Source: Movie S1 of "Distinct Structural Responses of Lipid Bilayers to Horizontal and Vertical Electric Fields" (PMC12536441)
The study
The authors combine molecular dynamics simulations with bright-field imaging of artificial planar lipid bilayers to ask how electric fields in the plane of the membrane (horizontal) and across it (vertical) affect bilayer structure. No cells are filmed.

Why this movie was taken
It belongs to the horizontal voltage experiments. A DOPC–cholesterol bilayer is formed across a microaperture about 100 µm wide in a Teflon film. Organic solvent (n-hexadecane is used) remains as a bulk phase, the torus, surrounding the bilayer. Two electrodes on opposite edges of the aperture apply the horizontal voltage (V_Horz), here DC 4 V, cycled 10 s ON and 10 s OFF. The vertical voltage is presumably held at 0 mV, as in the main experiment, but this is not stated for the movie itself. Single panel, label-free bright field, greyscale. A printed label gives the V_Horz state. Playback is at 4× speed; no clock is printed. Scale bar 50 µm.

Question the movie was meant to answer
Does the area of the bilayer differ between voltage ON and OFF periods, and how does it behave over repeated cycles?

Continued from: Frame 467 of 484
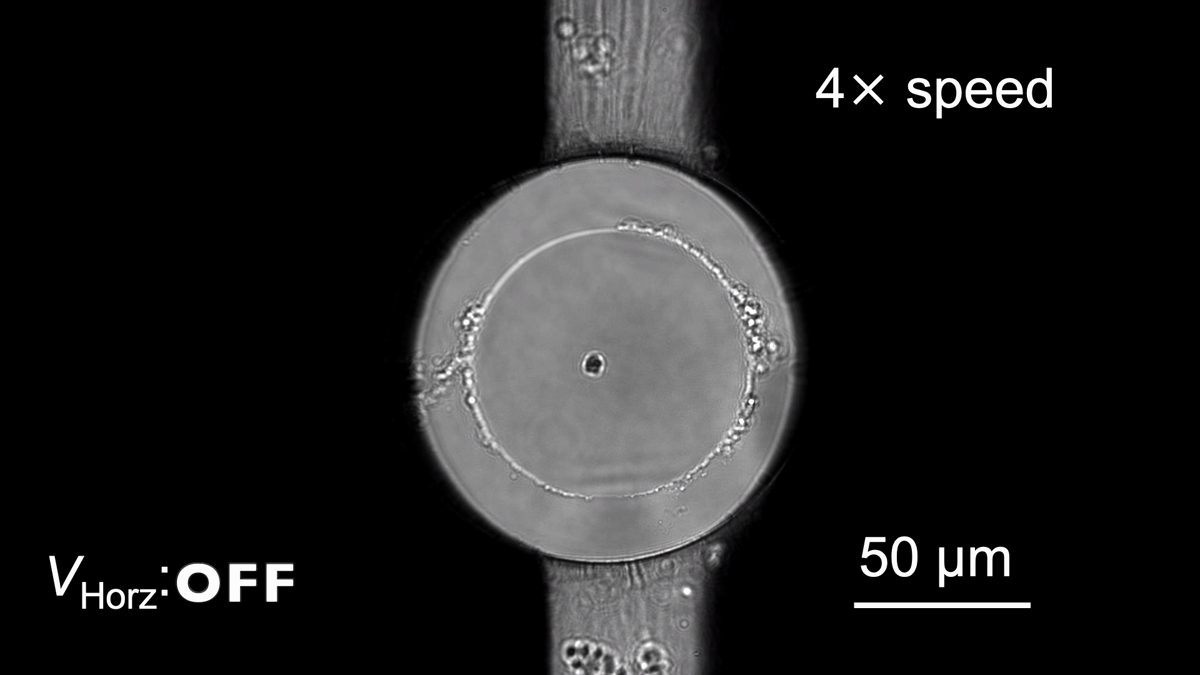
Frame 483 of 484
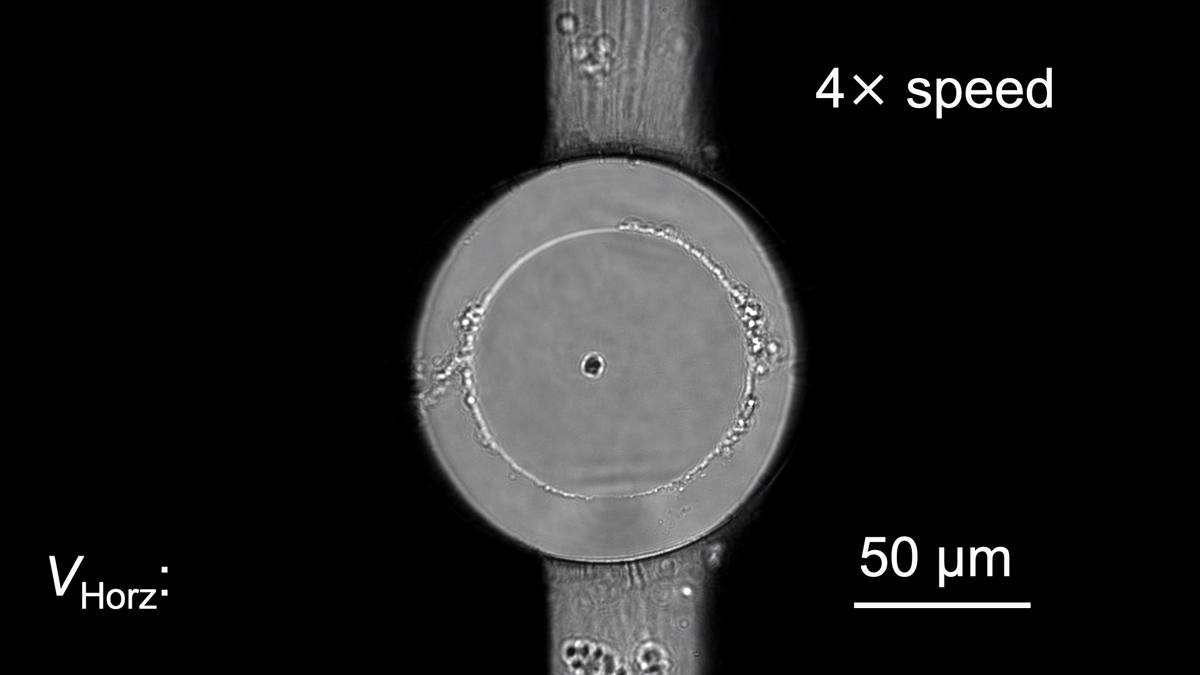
The bilayer finishes returning to its resting position and still gains a little area, about 0.5% over roughly 2 s. The edge at the branched cluster advances only about 0.2 µm and the other edges 0.1 µm or less; at the pace of the earlier return, the cluster edge would have moved more than 1 µm. Re-zipping has therefore slowed strongly but not stopped, probably as slow hexadecane drainage while capillary pressure and monolayer tensions come into balance. Beads on the top arc and far side, having stopped sliding back, creep clockwise by 0.2–0.4 µm, and those at the cluster are still. The shading over the bilayer has cleared with no response from the edge, supporting a cause outside the membrane.

The label blanks only about 6 s into this OFF period, so it probably reflects the end of the clip rather than a fourth ON switch. Across three cycles, the membrane survives, loses about 3.5% of its area under voltage each time and regains at least that much afterward, ending about 2.5% larger than it began. This fits a reversible shift in edge balance on top of slow net growth. How the field acts remains unresolved.

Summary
The cell-free bilayer is two lipid monolayers zipped together and bordered by a hexadecane torus. Its edge moves as tensions and solvent redistribute, so area can change without much lipid stretching. Times assume 30 fps playback. At rest (0 to ~8.4 s) it is nearly round, about 76 µm across, and steady to 0.2% in area. Each ON period (response at ~8.5–18, 29–38 and 49–59 s) brings the same sequence: the bilayer loses area, a third of it in the first quarter second, shifts about 1.9 µm away from the branched cluster toward the opposite presumed electrode, and goes on shrinking slowly at about 0.2% per second to the end. Beads meanwhile turn clockwise along the edge. Each OFF period reverses this. Area begins to rise within one frame of the first response, the sideways return follows with a time constant of about 1 s, and slow re-zipping continues for seconds. Beads on the top arc and far side slide back counterclockwise, while those near the cluster do so only slowly or little. The printed label can be off by up to about a second, most clearly at the second ON. The bilayer never ruptures.

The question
Yes: bilayer area is smaller with 4 V ON than OFF in all three cycles, by 3.4–3.6% from the start to the end of each ON period, and it grows back by 4.4–4.6% in each full OFF period (3.8% in the last, which the clip cuts short). The change is therefore reversible, on top of a slow net growth of about 1% per cycle, so the bilayer ends about 2.5% larger than it began. Frames 62 and 136, 204 and 287, and 361 and 439 show it best: the edges facing both clear strips draw in under voltage and move out afterward, which translation toward an electrode cannot produce. The changes are far above the frame-to-frame scatter of about 0.1%. Beads hide part of the edge, so the absolute area is less certain than its changes. The movie shows one membrane and cannot identify the mechanism. The direction is opposite to the area growth reported when voltage is applied across a solvent-bordered bilayer (PMC9959114).

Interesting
First, the area change has a fast step and a slow creep, with the sideways shift in between. The fast step could be local unzipping or a small elastic change, and the rest hexadecane draining through the torus. I am confident of the timing, not the cause. Faster imaging with simultaneous capacitance would separate thickness from area.

Second, the circulation weakens from about 0.8 to 0.4 µm/s between the first and third ON periods while the area loss stays the same, so the two are probably separate effects. Beads end about 14–20 µm clockwise of their start. Tracer particles in each phase, no-voltage controls and varied salt would help. The bilayer also moves toward the same electrode every time; reversing DC polarity and trying AC would separate polarity-dependent flow from effects that depend only on field strength.

Third, the branched cluster is carried toward material at the aperture rim and appears to touch it from the second OFF period on. It does not look like an effective tether: beads there circulate as fast as elsewhere after the first second of each ON period, the slowing had begun before contact and occurs all around the edge, and the bilayer's return is no slower afterward. I am moderately sure of the contact. Focus stacks or bead-free membranes could test it.

